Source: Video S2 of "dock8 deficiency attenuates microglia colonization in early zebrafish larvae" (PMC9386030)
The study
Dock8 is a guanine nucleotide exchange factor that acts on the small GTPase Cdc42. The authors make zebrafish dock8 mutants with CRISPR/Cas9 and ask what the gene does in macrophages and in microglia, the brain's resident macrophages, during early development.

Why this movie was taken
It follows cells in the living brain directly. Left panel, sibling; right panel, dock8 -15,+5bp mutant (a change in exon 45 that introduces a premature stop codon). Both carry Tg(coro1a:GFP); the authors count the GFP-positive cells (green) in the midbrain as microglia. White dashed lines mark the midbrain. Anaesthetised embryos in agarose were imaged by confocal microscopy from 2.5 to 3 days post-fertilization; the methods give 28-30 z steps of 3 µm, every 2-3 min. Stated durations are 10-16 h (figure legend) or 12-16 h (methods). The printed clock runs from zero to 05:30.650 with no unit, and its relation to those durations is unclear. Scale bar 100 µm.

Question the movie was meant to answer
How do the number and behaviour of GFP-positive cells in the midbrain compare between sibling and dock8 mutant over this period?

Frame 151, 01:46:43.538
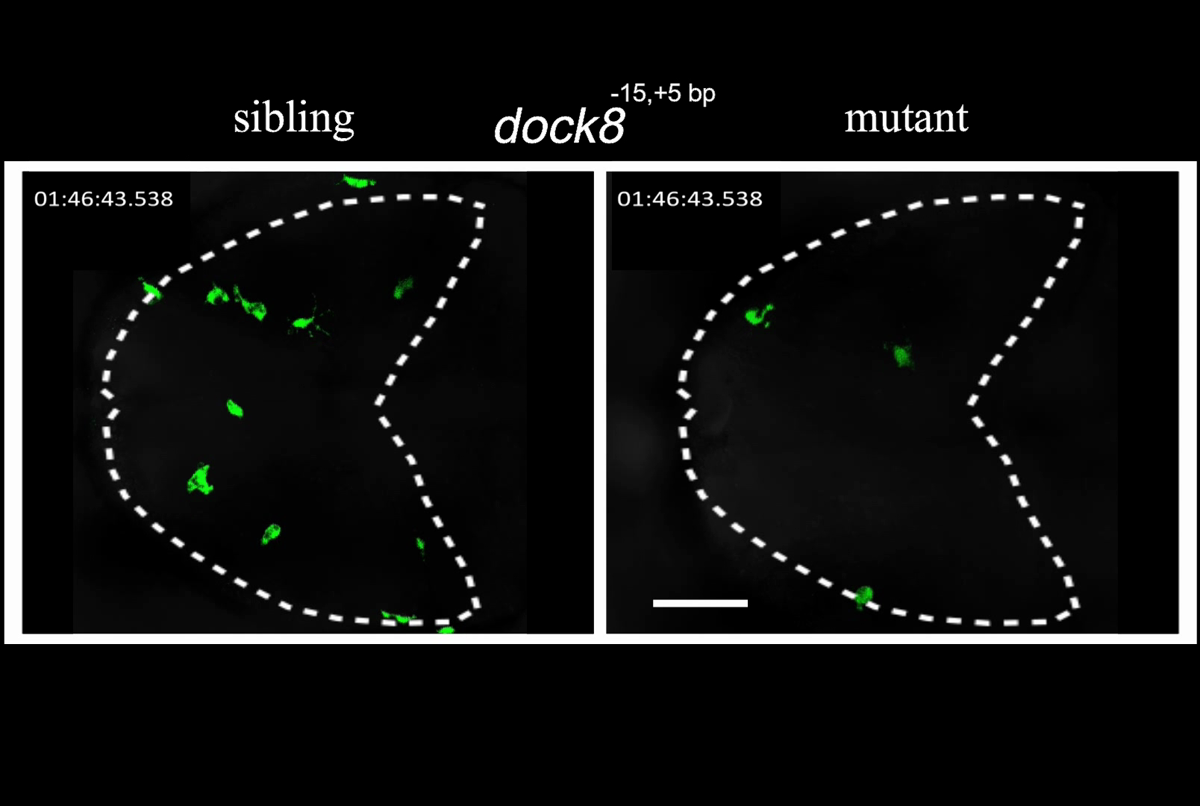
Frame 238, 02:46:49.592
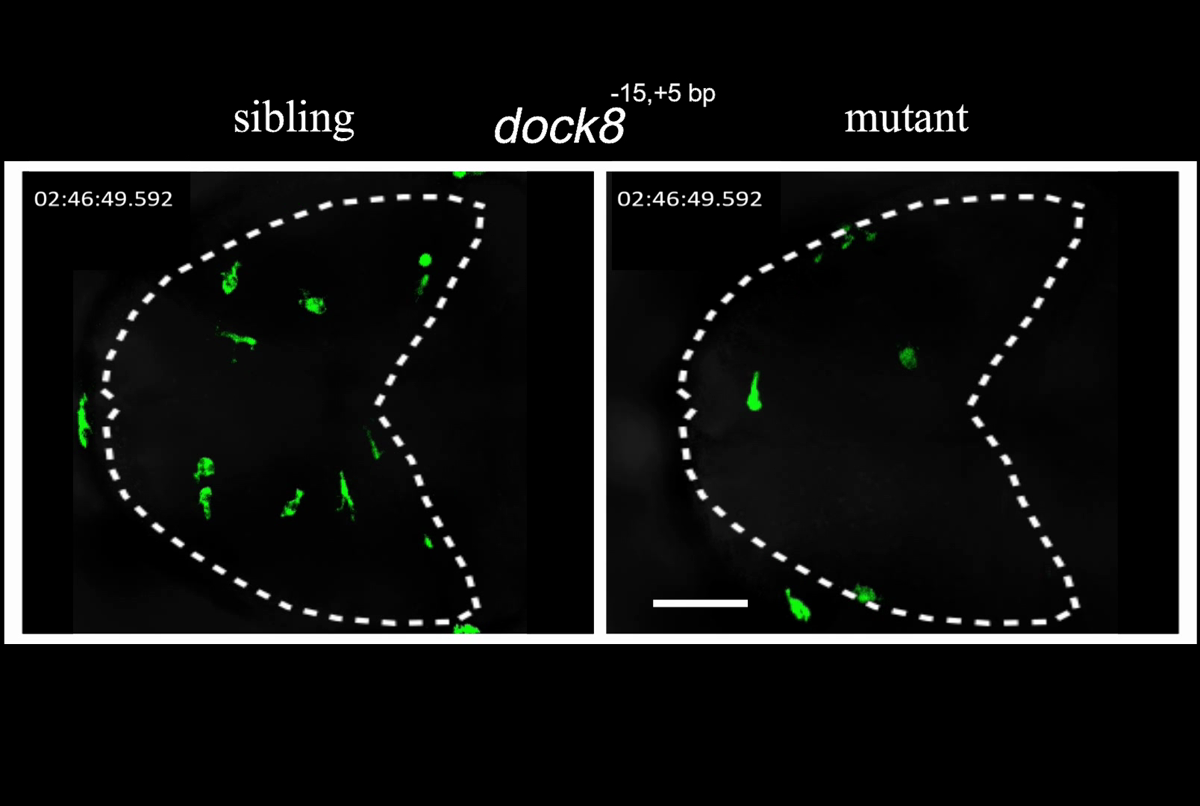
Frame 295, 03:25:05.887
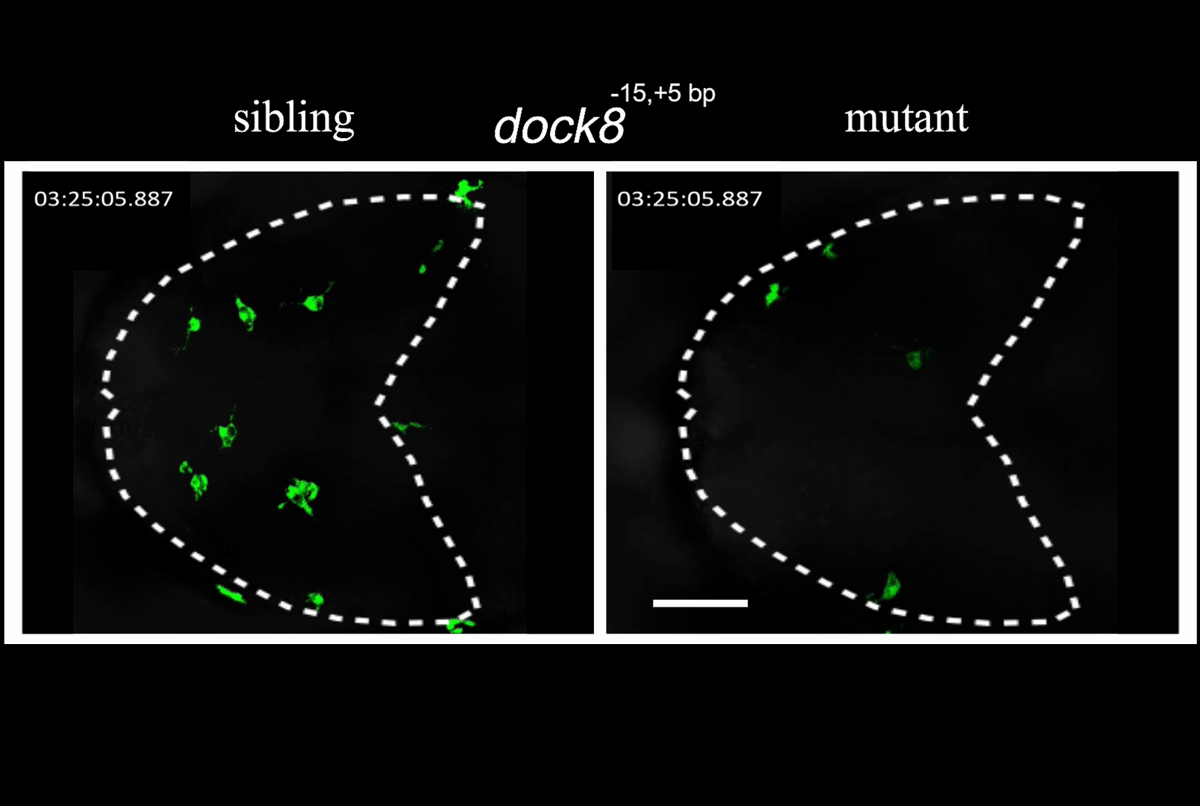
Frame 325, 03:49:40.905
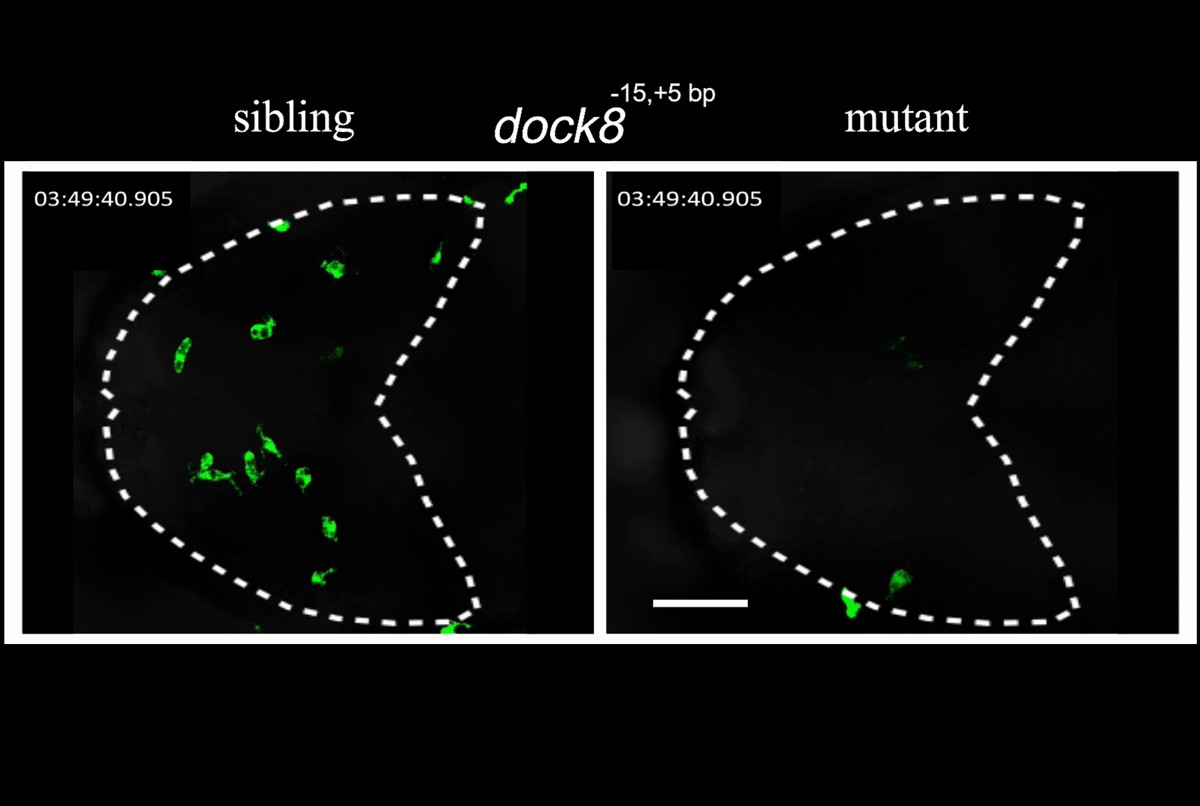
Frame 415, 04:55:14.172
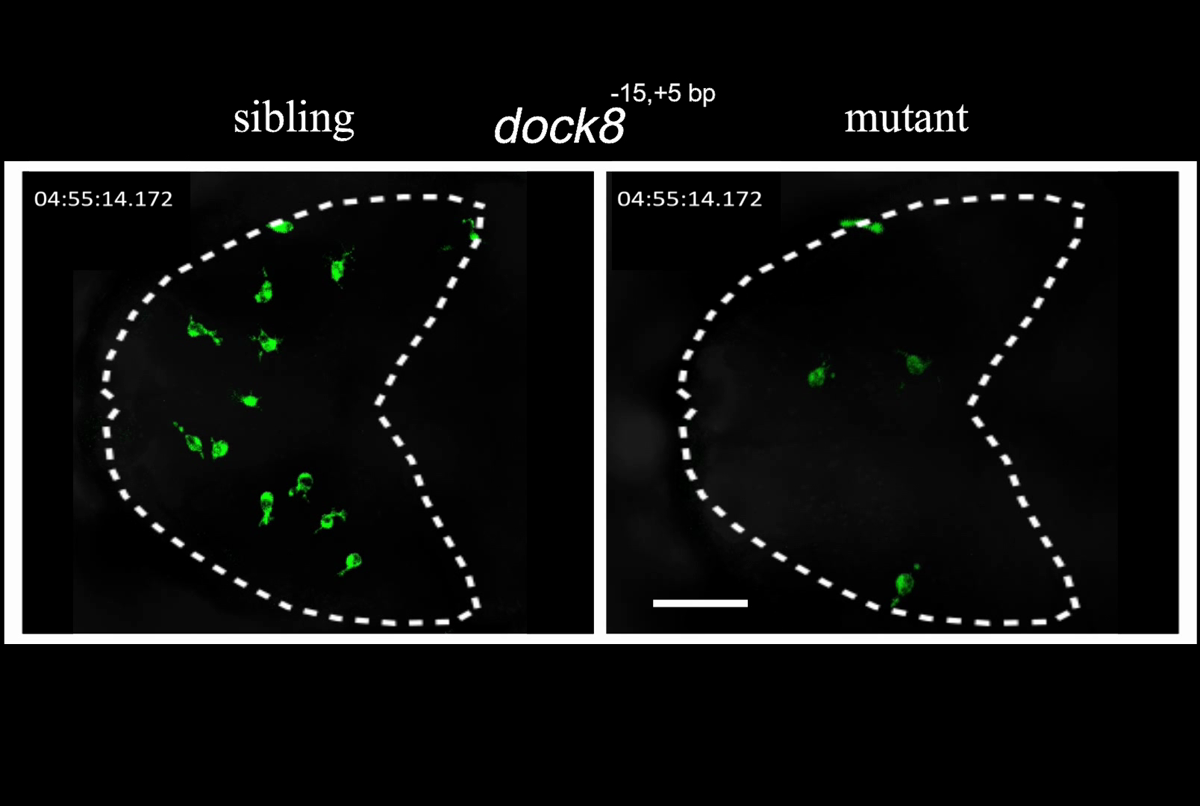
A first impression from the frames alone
Mutant newcomers repeatedly appear at the same anterolateral zone and are then lost, as if colonisation fails after arrival. Seen: GFP-positive cells or pieces appear just inside this margin at about 01:46, 03:19, 07:41 to 08:33, 09:55, 11:03, 12:15 and at the end. Except for the last, each fades, returns to the border or moves off. The sibling uses comparable anterolateral margins, where at least one entrant stays (about 14:07 onward). Inference: arrival at the edge is not the only limiting step. Dock8 loss may impair retention, deeper penetration or survival after entry. A single indecisive cell or a depth effect could produce the same pattern.

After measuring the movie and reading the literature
Mutant edge cells come and go; cause untested
In the one mutant larva shown, immune cells visited one front-side edge of the midbrain about seven times and none of the six completed visits was seen to become a lasting cell, but a normal sibling also has edge visitors that leave, so the movie cannot show that colonisation fails after arrival.

The decisive tests cannot be made here. They are dwell time of whole cells, depth in z, a macrophage-only marker and many larvae. This is one mutant and one sibling, shown as flat projections.

What is seen is real but narrow. At the mutant's upper front-side edge, green cells appear in about seven episodes, and none of the six completed ones was seen to become a lasting cell. Fragments tracked there last a median of 33 minutes and mostly stay within 50 µm of the outline. The visitors are mixed: some are branched and slow, others are long, fast and cross the tectum, and coro1a marks neutrophils as well as macrophages.

Away from that edge the pattern differs. An edge cell on the opposite flank, present from the first frame, touches the border near 1:30 and later stays inside. Another cell first shows deep in the interior at 4.24 h and remains for 718 minutes. Its entry is not seen, so it may have arrived from below or come into view. I therefore do not count it as proof of retention.

The imaging window is unstable. A resident that never leaves fades to near zero and returns in one step four times. Upper-flank signal rises at all four returns (circular-shift p=0.006, exploratory) and lower-flank signal falls at all three where there was any. A shift of a tilted head would do this, but that is inference. It also explains little: only one of nine upper-flank onsets, and none of four sharp losses, falls at a reset. Several visits end by sliding to the border. Most visits are therefore probably real movement.

The sibling does not settle it. There too a margin cell lingers and leaves, while a cell that brightens inside from about 6:47 appears to persist for about five hours. Against my reading, five of nine sibling upper-flank fragments reach 65-78 µm, and none of 25 in the mutant exceeds 63 µm. That direction is what a retention defect would give, but resident sibling cells also wander outward into this zone.

The only other movie shows the yolk. The paper plots numbers in Fig. 5B, shows flank cells without comment in Fig. 5C and infers slow motility (Fig. 4). Edge entry is already known from work it cites. Ordinary edge traffic is the likeliest account; failure after arrival remains possible at about 0.12-0.15 and untested.

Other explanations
1. Dock8 loss impairs retention or penetration after arrival (about 0.15). For: 0 of 6 completed visits converted; 5 of 9 sibling upper-flank fragments reach 65-78 µm against 0 of 25 in the mutant. Against: fragments are not cells; the sibling started with more interior cells that wander into this zone (a check shows one moving outward into it), so its deep tracks are not all entrants; C stayed; one larva.

2. Loss of view by z drift or refocus as the main cause (about 0.15). For: a check coincidences. Against: 1 of 9 onsets, 0 of 4 sharp losses.

3. One or two cells returning repeatedly (about 0.07 as the sole cause). For: same place and branched form. Against: two cells together at about 3:16-4:14 and 9:50-11:09. Identity is untestable across gaps.

4. Death or shattering of entrants (about 0.03). For: fragmented look. Against: fragments recur with an intact cell and I noticed no lasting debris; no death marker.

The authors' slow-motility account concerns how many arrive and is compatible with all of these.

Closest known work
Nearest opened: PMC9386030 (source): same larva pair, fewer midbrain cells, slower yolk macrophages. What is left over: the intermittent visits at one flank, in one larva, with no tested cause. Its introduction cites entry through the lateral periphery between eye and brain and through the ventral periphery, so edge arrivals are expected.

PMC6451432 (opened): il34 mutants have reduced brain seeding, placed at recruitment; same kind of deficit, different gene, no edge dwell times in the passages read.

PMC13314484 (opened): review; impaired migration of DOCK8-deficient macrophages, and cytothripsis in CD8 T cells; not reported for microglia in the passages read.

PMC8651297, PMC11524473: search openings only, not opened.

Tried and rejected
- My earlier argument that two mutant newcomers were retained: narrowed. C was present at time 0, and B's entry is unseen, so B may have come from below or into view.
- My earlier label of artefact: withdrawn. Focus resets match 1 of 9 onsets and 0 of 4 sharp losses.
- A check reset statistics: replaced by a check. The resets were chosen after seeing the trace, so p values are exploratory.
- Visibility of the flank when A is dim or bright, 41% against 52%: weak, and does not support focus as the main cause.
- Brightness as depth: no consistent trend with distance from the outline.
- Genotype comparison of track lengths (27 against 4 tracks >3 h): not used, since tracks fragment, some sibling tracks lie outside the outline and display saturation differs.
- Duplicate frames: removed; they do not cause the visits.

